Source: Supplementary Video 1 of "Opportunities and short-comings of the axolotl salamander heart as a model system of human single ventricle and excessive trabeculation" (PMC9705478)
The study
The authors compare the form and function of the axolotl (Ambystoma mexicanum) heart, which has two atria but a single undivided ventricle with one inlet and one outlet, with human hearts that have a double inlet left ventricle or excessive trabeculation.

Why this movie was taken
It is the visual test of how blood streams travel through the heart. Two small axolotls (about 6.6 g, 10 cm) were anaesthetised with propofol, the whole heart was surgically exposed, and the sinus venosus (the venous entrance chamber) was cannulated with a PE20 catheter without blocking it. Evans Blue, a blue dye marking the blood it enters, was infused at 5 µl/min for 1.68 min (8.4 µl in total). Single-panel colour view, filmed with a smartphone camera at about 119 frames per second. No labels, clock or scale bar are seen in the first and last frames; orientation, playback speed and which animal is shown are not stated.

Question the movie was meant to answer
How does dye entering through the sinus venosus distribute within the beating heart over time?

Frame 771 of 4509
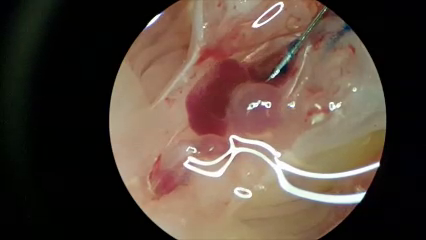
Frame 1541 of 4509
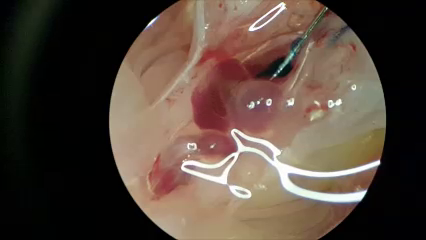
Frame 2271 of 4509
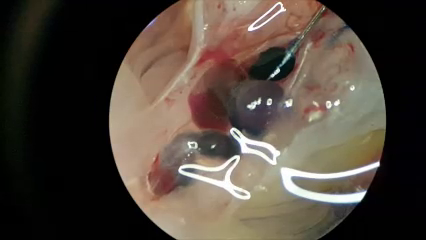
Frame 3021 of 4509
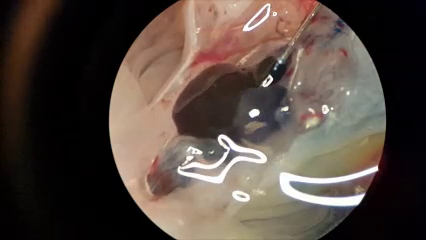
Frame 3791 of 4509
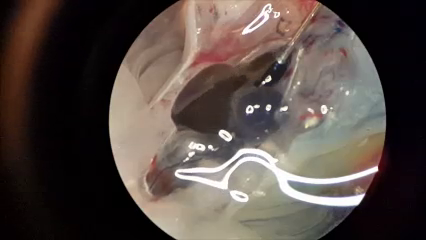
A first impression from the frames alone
Dye shows in the ventricle before it shows in the visible atrium upstream. Seen in frames: at 1929 the filled ventricle is already dusky brown and at 2058 nearly black, while the visible collapsed atrium is still reddish. The notes put half-rise at about 1920 to 1980 in the outflow side of the ventricle and outflow tract, but about 2100 in the visible right atrium. This order is unexpected if blood goes sinus venosus, right atrium, ventricle. Inference: the dyed stream may run along a hidden path from the sinus venosus near the inlet without mixing through the visible atrial body, or the visible wall may be mostly left atrium. Greater blood depth in the ventricle could also reveal weak dye sooner.

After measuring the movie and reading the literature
Dye darkens inner atrium, outer lobe stays red
In one movie of one axolotl heart, blue dye from the body veins starts to show in the part of the atrium beside the ventricle at about the same time as in the ventricle, while an outer lobe of the atrium stays mostly red for roughly 12 to 18 more beats, so dye is not shown to skip the atrium.

This is one infusion in one axolotl. Blood from the body veins should pass from the sinus venosus to the right atrium and then to the ventricle. The first reader saw the ventricle darken while the visible atrium was still red, and suspected a hidden route.

The stated order is not borne out. The AV-facing atrium began to darken 30 frames after the ventricle's centre (95% -70 to 100) and 10 before its cranial side (-100 to 60), so neither leads within two to three beats. Measured as a share of its own rise by frame 2400, no atrial point was behind the ventricle (11 of 11 atrial points ahead of the 7 ventricular points at 1850 to 1950). One ventricular corner did rise earlier, but it touches the dye-filled sinus and may be shine-through, which I could not test. The frames quoted pair a full ventricle with an empty atrium. When the atrium is full, a dark patch lies beside the atrioventricular groove from about 1881.

What remains is a difference in extent. At full-atrium phase, 5 of 5 patches in the outer, cranial lobe reached an index of only 0.44 to 0.54 by frames 2250 to 2400, against 0.87 to 1.20 in 13 of 13 AV-facing and ventricular patches. Their rise to late level was half complete 400 to 600 frames later, about 12 to 18 beats, and part of the lobe was still crimson at 2737 to 2801. The lobe did show a small early rise, so a late start is not claimed.

The simplest account is ordinary. Dye takes the normal path through the atrium beside the inlet, and the outer lobe holds other blood. The paper's own axolotl section places the right atrium next to the atrioventricular canal and the left atrium beyond it, and it describes an almost complete septum. The lobe is therefore plausibly left atrium. Against this, no septum is visible, the dye fades smoothly, and the reddest part is cranial rather than simply on the animal's left. A poorly washed recess of the right atrium is not excluded. Cause is inferred throughout.

The paper reports from this movie that dye did not mix completely in the ventricle, without timing the atrium. The nearest independent paper opened shows distinct right and left atrial inflows in Xenopus. Only the uneven wash-in of the visible atrium is new here. A dorsal view or dye in the pulmonary vein would identify the lobe.

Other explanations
1. Phase mismatch. Exaggerates the effect in the quoted frames; does not explain a lobe that is redder at full-atrium phase. Contributes 90%; sole cause 7%.
2. Greater blood depth in ventricle. Baseline green absorbance is similar (ventricle centre 3.01, outer atrium 3.03, AV-facing 3.12), but green is near saturation, so depth is only partly cancelled. Sole cause 7%.
3. Dye bypasses the whole atrium. Dark atrial patch and overlapping onset speak against; a dorsal structure seen through the atrium would look alike and is not excluded. 5%.
4. Sinus venosus shining through. Could explain the caudal corner's lead (about 40%); not the cranial ventricle and outflow tract rise.
5. Exposure or colour drift. Regions in the same frame diverge. Small early rises in all atrial points could be partly this. Sole cause 3%; late levels less secure because the view and colour change after 2500.

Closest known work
PMC9705478 (source, opened): same movie; claims incomplete mixing in the ventricle and describes septated atria; does not time dye in parts of the atrium.
PMC13570341 (opened, matched passages): nearest independent result. In Xenopus, systemic-vein microbubbles enter from the right atrium and prefer the right side of the ventricle; pulmonary-vein microbubbles enter from the left atrium and spread to both sides. Same idea of distinct atrial inflows; differs in species and method, and the passages read give no atrial wash-in comparison.
Lewis and Hanken 2017: abstract only, inside Supplement 2, not opened; sinoatrial aperture in a posterodorsal extension of the right atrium (salamanders).
Left as new: only the uneven wash-in of the visible atrium, in one heart.

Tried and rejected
First pale reference box was unsteady, replaced in a check. Single-region half-rise times used an early plateau, had few full-atrium frames late, and gave the outer lobe 1977; reported above as contrary. Outer-lobe onset fits (1600-1670, some on the search limit) mean its start is not measured as late and cannot be dated. Systolic ventricle index too noisy. Phase fitted only to 2500; later values use each patch's darkest frames and the heart shifts, so late half-times are approximate. Ten searches found no axolotl atrial wash-in study; open-access only.

